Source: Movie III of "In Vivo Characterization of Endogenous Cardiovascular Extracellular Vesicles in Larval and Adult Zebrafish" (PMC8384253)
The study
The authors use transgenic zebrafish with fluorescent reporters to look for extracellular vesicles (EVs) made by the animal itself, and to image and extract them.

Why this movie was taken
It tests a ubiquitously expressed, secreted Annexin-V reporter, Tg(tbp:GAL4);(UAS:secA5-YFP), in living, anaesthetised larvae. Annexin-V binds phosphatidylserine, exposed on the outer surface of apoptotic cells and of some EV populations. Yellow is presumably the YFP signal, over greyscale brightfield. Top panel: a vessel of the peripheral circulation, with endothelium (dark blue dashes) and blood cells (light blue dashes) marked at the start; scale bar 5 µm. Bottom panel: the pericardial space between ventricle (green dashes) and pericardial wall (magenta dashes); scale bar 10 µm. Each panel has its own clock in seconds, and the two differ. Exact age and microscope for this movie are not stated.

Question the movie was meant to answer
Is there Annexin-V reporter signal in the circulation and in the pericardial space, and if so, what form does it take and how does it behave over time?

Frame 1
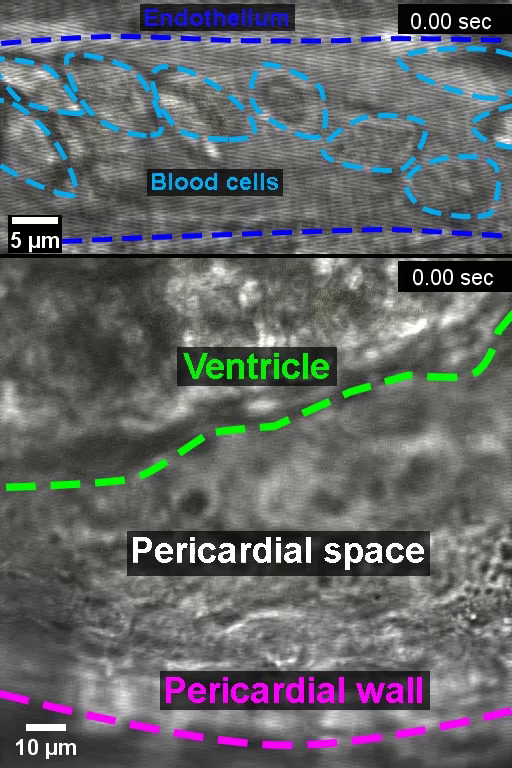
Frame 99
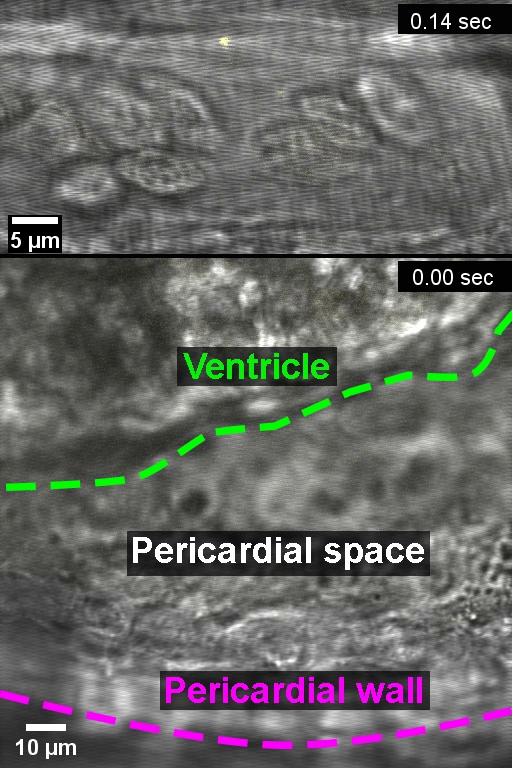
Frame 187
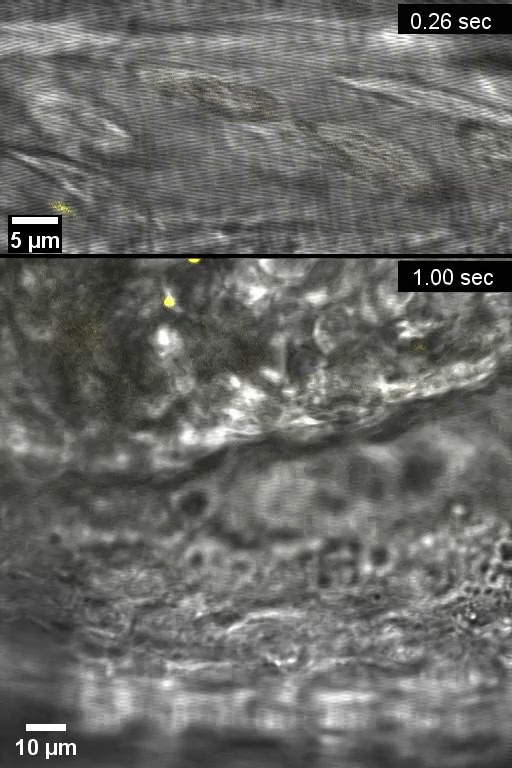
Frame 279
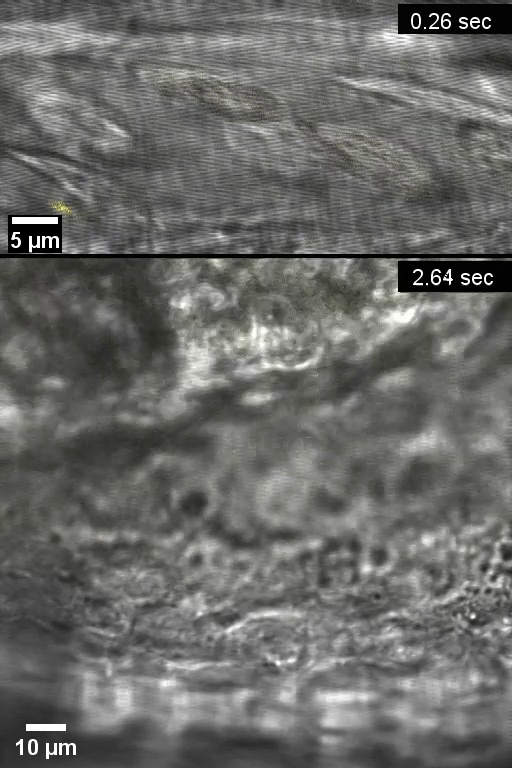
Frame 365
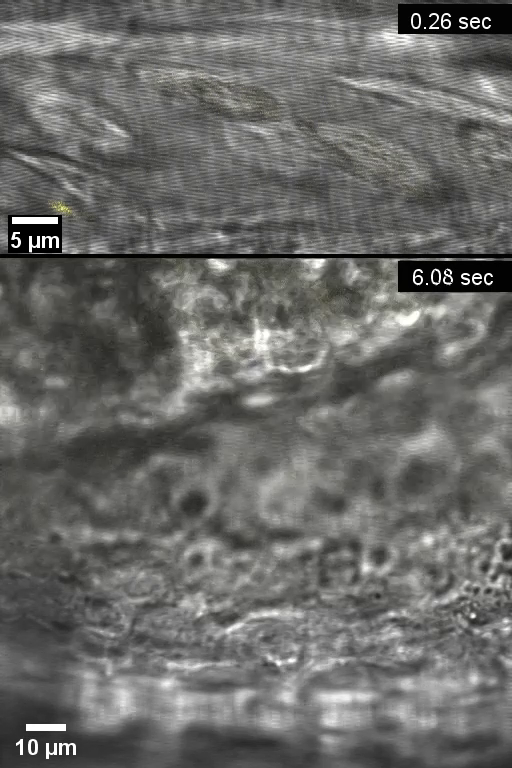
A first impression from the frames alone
A cell-sized, densely speckled Annexin-V-positive body floats in the pericardial space. Seen: a crisp, round body about 10 µm across follows the fluid path at 0.72-0.92 s. It carries many reporter puncta rather than a smooth shell, and is not recognised again through 13.04 s. Known: Annexin-V binds exposed phosphatidylserine, and phagocytes can hold labelled debris as internal puncta. Inference: it could be a blebbing, dying cell that sheds the small particles, a phagocyte collecting them, or a detached epicardial-lineage cell. Each would make it a local source or sink of the EV-like spots in the same fluid. The background mentions only EVs and does not explain a free positive cell.

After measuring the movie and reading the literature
A glowing free cell-sized body around the heart
In one young zebrafish, one free, round body about 10 micrometres wide, lit by a reporter meant to mark dying cells, is washed back and forth in the fluid around the beating heart, in a space the authors' text describes as free of moving cells.

What cannot be tested comes first. This is one body in one larva (1 of 1), with no lineage, caspase or macrophage marker, no volume imaging and no reporter-negative control. Its identity, and what its YFP means, stay open.

The fluid around a zebrafish heart at three days carries particles that the authors call extracellular vesicles. In their Annexin-V movie it also carries something much larger. For six consecutive frames (0.72-0.92 s) a round YFP-positive body about 10 µm across crosses the field, covering over twenty times the area of an EV-like spot seen just before. The first reader saw it correctly but thought it was lost. Comparing the same moment of successive beats, brightfield shows a refractile body on one path: dark core before the YFP frames, bright core afterwards, followed from about 0.32 to 1.96 s. That fits a refractile sphere moving through focus. A blurred small vesicle should change diameter and shrink to a point; this one stays 36-40 px wide.

Some measurements cut the other way. YFP switches on and off within single frames, without a growing cap. The core flips between bright and dark more than once while YFP is visible. Coarse patches repeat over frames 183-185 but not from 181 or 182 onwards, and fine speckle hardly repeats at all. The label is rim-weighted, so 'densely speckled' is partly single-frame noise.

A dying or stressed cell exposing phosphatidylserine is the leading reading, at about even odds. A cell making the reporter itself, a phagocyte or an autofluorescent globule remain possible. Nothing is seen leaving or joining the body, so a role as source or sink of vesicles is untested.

The source paper does not mention it. Its text calls the pericardial space 'devoid of free moving cells at this stage', ruling out EV interaction with cells, and Supplemental Figure II shows only point-like particles. Yet the legend of Movie VII says 'limited cells', and that movie labels one. One body here supports 'few' rather than 'none', if it is a cell.

Free cells are not new. The nearest work reports free tcf21-positive cells or aggregates at 74-120 hpf (PMC4048602); proepicardial cells are released at 60-72 hpf and carried by flow (PMC4050495). Secreted Annexin-V YFP marks rounded dying cells in embryonic mouse heart (PMC7205869). What is left as new is one reporter-positive body free in pericardial fluid. None of five other movies shows one, but none uses this reporter and my search was weak.

Verdict: a real body and a modest new case of a known kind, useful mainly because it qualifies the no-free-cells premise.

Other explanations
Shares with the 50% above sum to 100%.
1. Cell that itself makes secA5-YFP and shows intracellular cargo, with no exposed PS. For: ubiquitous driver; a mouse sA5-YFP study reports weak intracellular background in producing cells; patchy label with a hole. Against: surrounding tissue in view is not similarly bright; rim weighting. 18%.
2. Phagocyte holding labelled debris. For: coarse patches over 183-185; leukocytes occur in the pericardial cavity and macrophages engulf proepicardial cells when there is no heartbeat (PMC6633599). Against: round, smooth outline, no processes seen. 12%.
3. Autofluorescent or yolk/lipid-like globule. For: strong refraction; yolk is very bright in the reporter overview; no negative control. Against: patchy, rim-weighted YFP with an inclusion. 12%.
4. Defocused image of a small EV. For: abrupt on/off and changing core contrast do not exclude it outright. Against: extent stays 36-40 px for 6 frames and never shrinks to a point; YFP is lost rather than spread when brightfield is out of focus; confocal detection. 4%.
5. Loose EV cluster. Against: coherent refraction and shape. The pattern holds for only 3 frames. 3%.
6. Video artefact or splice. Against: continuous clock and one path on both sides of the YFP window. 1%.

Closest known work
NEAREST: PMC4048602 (opened, passages read): tcf21+ cells or aggregates move free in the zebrafish pericardial space, 74-120 hpf. Same: free cells, place and age. Left as new: an Annexin-V-reporter-positive free body, seen live among reporter-positive particles (n = 1).
PMC4050495 (opened, passages read): PE cells released singly or in small groups at 60-72 hpf and carried by fluid flow. Same motion; no death marker.
PMC6633599 (opened, passages read): extruded PE cells; in hearts that do not beat, leukocytes increase and macrophages engulf PE cells. Differs: not a free Annexin-positive cell in a beating heart.
PMC7205869 (opened, passages read): secreted Annexin V-YFP in mouse heart; rounded labelled cells and bodies in ventricle, left epicardium and outflow tract. Same reporter principle; not free in pericardial fluid.
PMC8394350 (opened, passages read): UAS:secA5-YFP zebrafish heart line; the passages returned mention no free pericardial cell.
PMC7754311 (abstract only): PE cells carried round the beating heart.

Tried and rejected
Defocused point source: judged unlikely from constant extent and loss of YFP when brightfield is out of focus. Dense stable puncta: weakened; fine texture does not repeat and the coarse pattern is lost between 182 and 183. 'Not seen again': rejected for brightfield. Faint yellow in 177-178 as early YFP: dropped, within the range of other frames. Blue channel as clean brightfield: not trusted, colour compression can leak yellow detail into it. Other-movie search: weak. The brightfield detector also returns many ventricular-motion false hits and its printout stopped at frame 264, so no claim is made about other bodies later or exactly when this one is lost. First script failed on an import and gave no result.

